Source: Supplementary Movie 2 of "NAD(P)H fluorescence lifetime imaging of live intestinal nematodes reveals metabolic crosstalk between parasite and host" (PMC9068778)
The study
The authors infect C57Bl/6 mice orally with larvae of the natural gut nematode Heligmosomoides polygyrus, open the explanted duodenum to expose its luminal side, and use two-photon microscopy, mainly NAD(P)H fluorescence lifetime imaging, to study the metabolism of worm and host tissue during acute infection (days 6 to 14).

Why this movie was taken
To look at a live adult worm in the intestinal lumen before examining its metabolism. It is an intensity movie, not a lifetime map. Blue and green: endogenous fluorescence of nematode and host tissue. Red: mucus labelled with the lipophilic dye BODIPY1. Excitation for this type of recording is 920 nm. Single panel, 500 x 500 µm; scale bar 250 µm. 120 frames; the printed clock runs 0 to 119 sec (about 1 s per frame), although the legend says every 2 s. The day after infection is not stated for this movie.

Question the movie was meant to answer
What, if anything, does the worm's body do over time in the mucus-filled lumen?

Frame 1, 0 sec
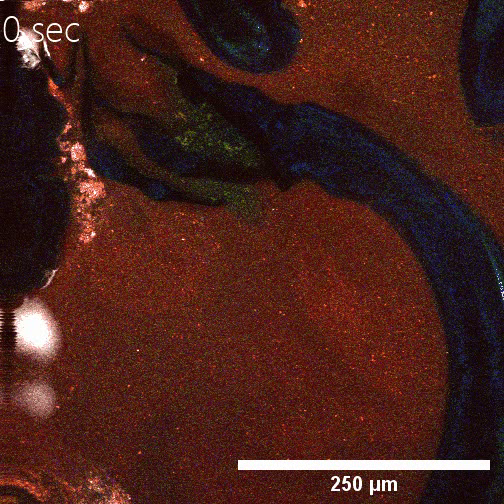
An adult *Heligmosomoides polygyrus* lies in the lumen of the mouse duodenum, embedded in BODIPY1-labelled mucus. Nematodes have only longitudinal body-wall muscles working against a pressurised body cavity and a tough, flexible collagen cuticle. In this species (the laboratory form is also called *H. bakeri*) the resting, and even the dead, body is a coil with loops about 295 µm across, close to the width of a duodenal villus, and live worms stretch parts of the body in order to move [PMC11461085]. Such muscle work needs ATP, so the body's activity is a useful prelude to metabolic imaging. At 920 nm, however, NAD(P)H is poorly excited [PMC10733979], so brightness here should not be read as metabolic state.

The worm holds a smooth arc, clearly wider than a resting loop, and its body excludes the mucus dye, as expected of an intact cuticle. Faint endogenous signal runs lengthwise inside, probably from body wall and internal organs. One end splays into membranous lobes that resemble a male's copulatory bursa, with yellow-green material of unknown origin between them; if so, this is the tail. Other dark, rounded profiles nearby could be further loops, another worm or villi. Brightly labelled clumps line one of them, probably mucus or shed cells.

A single frame cannot distinguish a held, partly stretched posture from a moment within a movement; the question is whether this bend changes, spreads or holds.

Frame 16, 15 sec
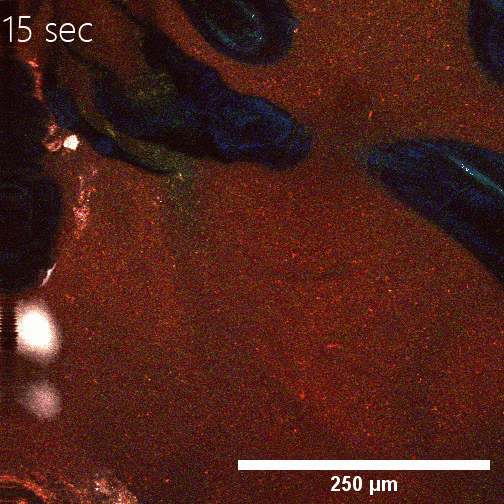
The worm moves almost throughout. In the first 6 seconds the trunk bows outward by about 35 µm while the lobed end slides some 25 µm away from it, toward the clump-lined profile. By 10 seconds the lobes have pushed on about 30 µm more and the trunk just behind them has left the optical plane. The clump-lined profile itself shifts by no more than about 3 µm at its rounded lower part, so drift of the whole sample is unlikely. The body first narrows behind the lobed end, showing two folds about 30 µm apart on its concave side at 8 seconds, and then appears as two pieces with dye-filled mucus between them. This is most likely one intact worm arching out of the thin plane, not a break. Unequal activity of longitudinal muscle would probably produce such a change, although a push from the gut wall cannot be excluded.

The yellow-green material travels with the lobes, so it is probably attached to them or held between them. The labelled clumps that touch the lobes are displaced by some 15–20 µm and partly leave the plane, perhaps pushed by the advancing lobes. From 10 to 15 seconds the lobes creep only about 13 µm, but the trunk still in view keeps swinging by roughly 5–10 µm per second, so the worm has slowed at its tail end rather than paused.

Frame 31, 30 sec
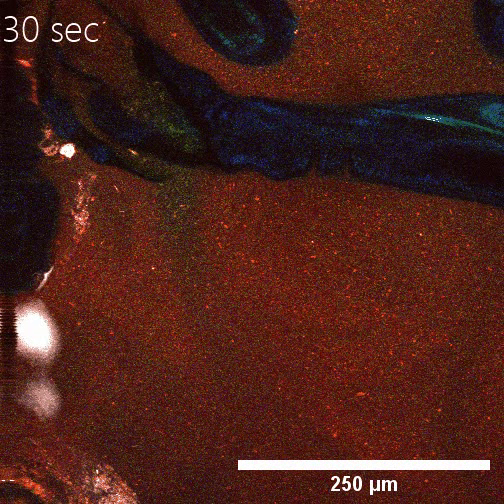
The worm has straightened the region behind its lobed end and now holds that posture. Between 15 and 18 seconds the two apparent pieces rejoin as one continuous body, supporting the earlier reading that an intact worm had arched out of the plane. The trunk swings about 60 µm and settles by 20 seconds, while the lobes and the clumps beside them shift less than about 10 µm. The resting body of this species is a coil, and its longitudinal muscles have been inferred to hold a helical tension that the worm must stretch against [PMC11461085]. The straight trunk is therefore probably an actively stretched state rather than a relaxed one, although nothing here reports muscle tension directly.

Two notches about 30 µm apart persist along one margin where the body rejoined, with mucus dye entering them. As the body re-enters the plane, thin bright lines run from them across its surface, and a similar pair showed as it left. They are probably cuticle creases on the shortened face of the out-of-plane bend, although the plane may be grazing the surface. The bright internal strand moved with the trunk, as an organ would; gut, reproductive tract or a male's spicule are all possible. From 20 to 30 seconds the trunk shifts only about 6 µm: the first real pause.

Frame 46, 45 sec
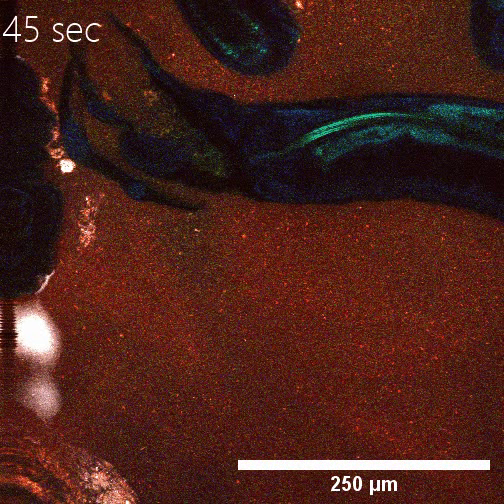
After about 12 seconds of near-stillness, the worm moves again in a quick bout between 42 and 45 seconds. The lobed tail end shifts nearly 50 µm toward the trunk, and the trunk behind it arches, probably as longitudinal muscle shortens one side or as the stretched body starts to spring back toward a coil. The clumps touching the lobes move about 17 µm, while distant bright bodies shift only some 2 µm, so the worm may be dragging local mucus and tissue, although a local gut-wall push remains possible.

The pause was not quite static: the trunk sank about 10 µm, the marginal notches faded by about 38 seconds and an internal spot appeared by 40–42 seconds, suggesting slow rolling or a depth change that took the creased surface out of the plane.

The plane now crosses deeper organs. Two thin, parallel, curved filaments point at the lobes, and beside them lies a broader granular band that ends in the spot. Paired spicules beside a copulatory bursa would fit, making a male likely; spicules in the laboratory strain average about 0.52 mm [PMC10941215], so only part of their length would lie in view. The band could be terminal gut or ejaculatory duct. The filaments' apparent advance could be the changed plane, so it does not show spicule protrusion.

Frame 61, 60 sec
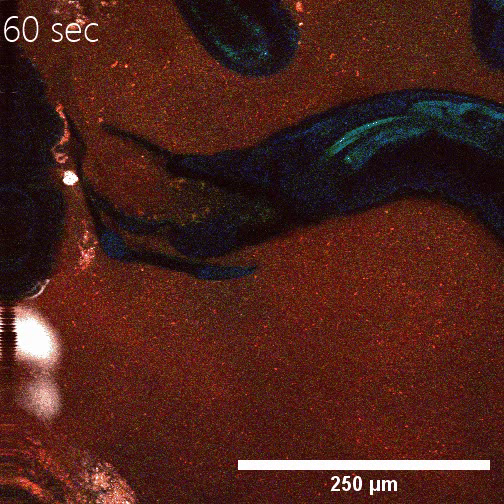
The worm bends its tail end sharply again, but the movement starts in the trunk. From 45 to 55 seconds the lobes stay almost in place while the trunk gradually deepens its arch; between 55 and 58 seconds the tail then swings toward the concave side and is still moving at 60. Displacement grows from about 25 µm at the paired filaments to roughly 80–100 µm at the lobes, as expected if longitudinal muscle shortens along the concave side and levers the tail round. The adjacent clumps shift only about 10–25 µm and other profiles stay put, which weakens the gut-wall explanation.

The lobes' nearly closed outline opens as they swing, perhaps by splaying or because the plane cuts them differently. Their thickened spots travel with them and could be muscular rays of a male's bursa. The filaments move with the trunk without entering the lobes, so spicule protrusion still has no support.

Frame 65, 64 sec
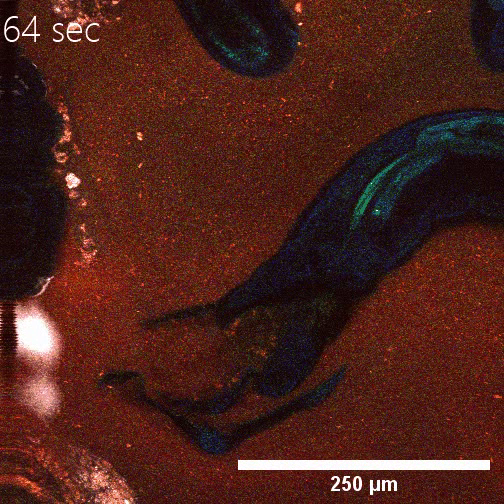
The worm drives its tail end through its largest swing so far, and the movement accelerates. The lobes shift only about 10–20 µm per second until 62 seconds, then roughly 60 and 120 µm in the next two seconds, about 200 µm in all. Lobes and tail turn together by about 35–40°, while the filaments inside travel only some 60 µm. The bend therefore lies mainly in the trunk, where longitudinal muscle on the concave side is probably shortening, perhaps helped by the body's own tendency to coil.

The late speed may also reflect release. One lobe margin lies along the clump-lined tissue until, by 63 seconds, the margins curl backward and this one buckles beside the clumps, with labelled material spread along it; by 64 both trail free in the mucus. Drag on flexible membranes, or weak adhesion giving way, would explain this better than active lobe flexing. The brightest clump and the neighbouring profiles shift by only a few micrometres, further weakening a gut-wall push.

The filaments keep their distance from the lobe base, roughly 70–80 µm, so there is still no spicule protrusion.

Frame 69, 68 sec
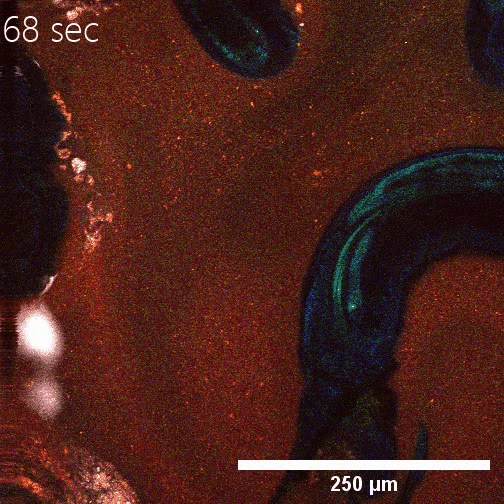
The worm finishes its swing, curling the tail end into a hook, then brakes. The filament tips advance about 60, 30 and 17 µm in successive seconds, then shift back about 10 µm by 68, while the trunk's crest retreats roughly 20 µm. The tail has turned about 40° further. The convex side stays smooth and small notches mark the concave side near the lobe base, as expected if longitudinal muscle shortened there. The hook's loop is about 240 µm wide along the body's midline, not far from the 295 µm reported for resting loops [PMC11461085], so passive recoil into the coiled shape may have added to the swing. The trunk also slid bodily before 67, so the push partly came from body out of view. The final retreat could be elastic recoil or the start of another bend.

The clumps spring back about 15 µm opposite to the swing by 65, then stay almost still; a bright body farther along the host surface shifts about 4 µm over the same seconds. This fits mucus and tissue that the lobes had been stretching, and argues against a gut-wall push. Most of the lobes have left the field. The filaments still end about 70 µm short of the lobe base, so spicule protrusion remains unsupported.

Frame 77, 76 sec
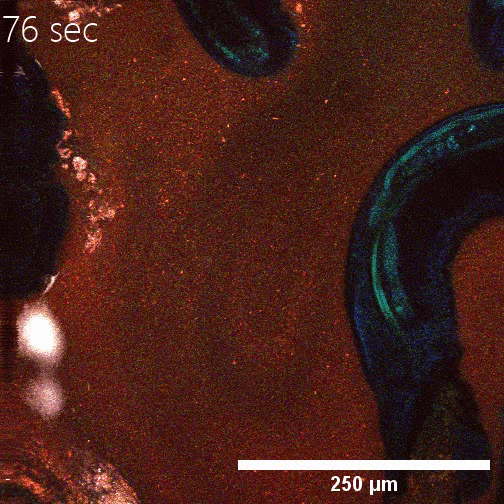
The worm is drawing its tail back toward the trunk outside the view, so the slight retreat at 68 seconds was the start of a new movement, not just brief elastic recoil. The movement comes in two pulses: the crest leads by about 17 µm in the first second, with the flank following by 11, and after slowing the flank jumps another 17 µm between 72 and 74 before nearly stopping by 76. In all, crest and flank move some 40–45 µm, and the lobe base nearly 70.

The visible arch keeps its loop width at roughly 245–250 µm along the midline while the trunk and filaments tilt in the same sense and the tail turns about 25°. Muscle contraction farther along the body, out of view, is therefore probably carrying this part round. The clumps and neighbouring profiles stay put, but a cluster of labelled specks seems to slip tailward along the vacated flank, suggesting fluid mucus filling in behind.

A granular patch appears in the internal strand, probably through sliding or rolling. The filaments show farther past the bright tip of the broader band beside them, but the gap to the lobes hardly changes: still no evidence of spicule protrusion.

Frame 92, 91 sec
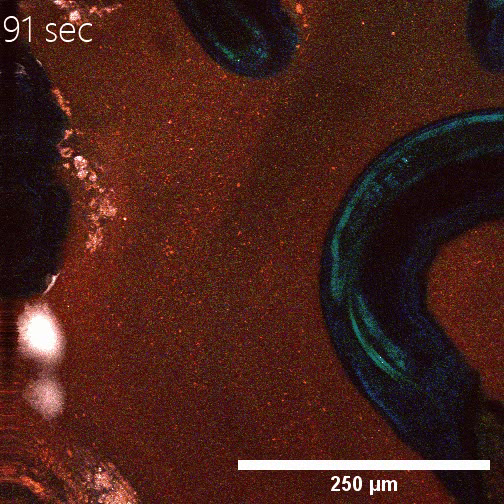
The worm goes from near-rest into a slide, feeding its body tailward through its own arch. From 76 to 84 seconds the withdrawal only creeps on, with the filament tips moving about 2 µm per second. After 84 the tail turns more quickly toward the concave side, and from 86 the flank, which had retreated about 13 µm, bulges outward by nearly 40 µm.

The trunk's crest barely shifts, yet the granular patch and strand end travel some 65–80 µm tailward, so the body is probably fed along its own arc by muscle work out of view. The loop stays about as wide as before, 235–250 µm along the midline. Sliding this far round such an arc would swing the tail by some 35°, so the observed turn of about 25° needs no extra local shortening. A body held near its resting coil and pushed along that curve would look like this. The clumps and neighbouring profiles stay put, again arguing against a gut-wall push.

The filaments turn together with little change in length and remain roughly 70 µm from the lobe base. They are carried with the body, with no sign of spicule protrusion.

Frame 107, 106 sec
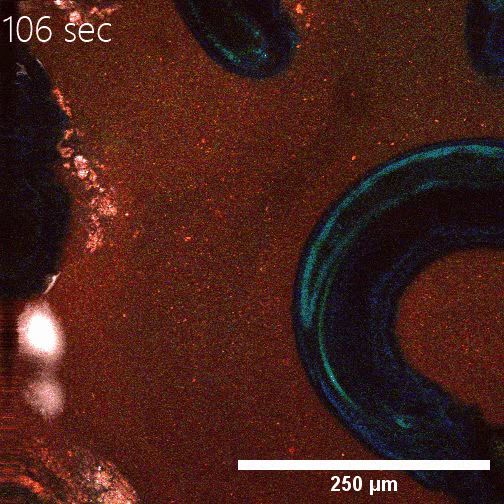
The worm keeps sliding tailward through its bend, then rolls or shifts in depth and settles. From 91 to 96 seconds the granular patch travels another 60 µm or so, the flank bulges nearly 40 µm outward and, unlike before, the trunk's crest also moves about 20 µm tailward. The whole arch is therefore being carried along, probably by muscle work out of view. The tail turns about 20° more toward the concave side, yet the loop stays about 240 µm wide along the midline, so sliding along a fixed curve explains the turn better than a stronger local contraction.

Between 98 and 101 the flank retreats about 10 µm while the patch vanishes, a second internal strand becomes clear and the broad band beside the filaments fades, leaving a small bright ring or crescent at its tail end, as a tube cut across would. Organs would not rearrange so quickly; the plane is probably cutting them differently. The ring remains some 70 µm from the lobe base, and the one filament still visible ends short of it, so spicule movement is still unsupported.

After 101 the worm barely moves: another pause, at close to the loop size reported for resting worms. Neighbouring profiles and clumps stayed put throughout.

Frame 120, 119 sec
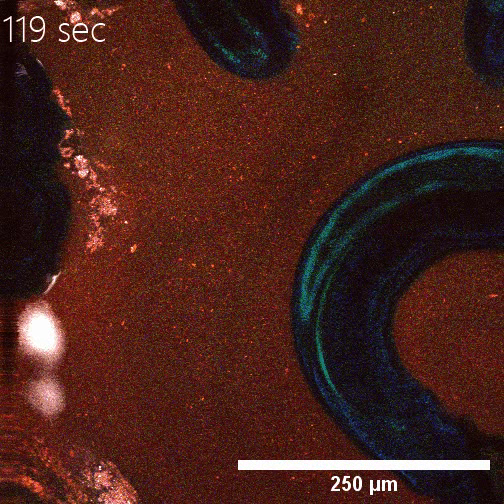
The worm mostly rests in its hook, then begins to ease it open near the tail as the movie ends. The flank hardly moves and the crest sinks only about 2 µm. Nearer the tail, the concave margin and lobe base drift some 10–15 µm toward the convex side, most clearly after about 113 seconds. Because the coil is the resting shape in this species [PMC11461085], simple relaxation would not be expected to open it. This may be the weak start of another active stretch, although the visible loop as a whole keeps its width and a change of depth could contribute.

The filament's visible end shortens by roughly 20 µm while the bright ring beyond it shifts only about 7 µm and dims. Both changes fit slow rolling or a depth shift, so they do not show spicule retraction.

Neighbouring profiles and clumps stay still. Across two minutes the worm alternated rests with bouts of stretching, bending and sliding. Host material moved much less, mainly where the lobes touched it, which points to the worm's own neuromuscular activity. The movie does not show what drives this, or how the worm's metabolism supports it.

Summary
An adult *H. polygyrus*, seen only at its lobed tail end, stretches, bends and slides in bouts separated by rests. Nematode body-wall muscle runs only lengthwise, and in this species the resting body is a coil with loops about 295 µm across, which live worms stretch open to move [PMC11461085]. At 0 sec the worm is in a wide arc. It moves from the start: by 10 sec the lobes have slid almost 60 µm toward the clump-lined profile and the body behind them has left the plane. It straightens behind the lobes at 15–20, probably by active stretching, and rests. It moves again at 42–45. The trunk then deepens its arch, and from 55 to 67 sec the tail swings round into a hook, fastest at 62–64, when the lobes come free beside the labelled clumps. Concave-side muscle, recoil toward the coil, or both could drive this. The tail is drawn back in two pulses by 76 sec. From about 84 to 96 sec the body slides tailward through its own arch, probably driven by muscle out of view, while the loop stays about 240 µm wide along its midline. It then rolls or changes depth (98–101) and mostly rests, easing slightly near the tail by 119. The mucus dye stays outside the body throughout, as expected of an intact cuticle.

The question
The movie answers this clearly for the visible tail region: the live worm repeatedly stretches, bends, swings, slides and pauses within the mucus. Comparing 0, 30, 64, 91 and 119 sec shows the change from arc to nearly straight trunk to hook. No cycle repeats, in line with the non-periodic stretching and coiling reported for isolated worms [PMC11461085]. The cause is answered only partly. Clumps touching the lobes are displaced by about 15–20 µm at a time and spring back about 15 µm once the lobes leave, while host profiles farther away shift only a few micrometres during the largest swing. The worm's own muscle is therefore the likeliest source, although early local gut-wall pushes cannot be excluded. The head and most of the body are out of view, so neither whole-body locomotion nor net travel can be judged. Intensity at 920 nm says nothing reliable here about metabolic state.

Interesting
1. Thin paired filaments inside the tail (45, 64, 91 sec) stay roughly 70–80 µm from the lobe base through the main swing and the later slide. They could be retracted spicules, which average about 0.52 mm in the laboratory strain [PMC10941215], so only part would be in view. With the bursa-like lobes this makes a male likely. The companion movie, whose legend names a male, shows no obvious bursa in the frames compared, so the two legends may have been swapped. Spectral imaging and dissection of the same worm would test the identification.

2. Yellow-green material travels with the lobes and looks much dimmer by 45–64 sec, perhaps because the plane changed. It could be worm secretion, mating residue or trapped host material; I have little confidence in any of these. Staining for host cells and mucin, with comparison of mated and unmated males, could separate them.

3. The loop width hardly changes from 68 to 119 sec (235–250 µm along the midline) even as the body slides through it, so the hook may be the resting coil rather than a held contraction; moderately likely. The lobes' release at 63–64 sec, with recoil of the clumps, suggests that sticky mucus also stores tension. Imaging before and after muscle paralysis or mucolytic treatment, with beads tracking mucus flow, would test both.

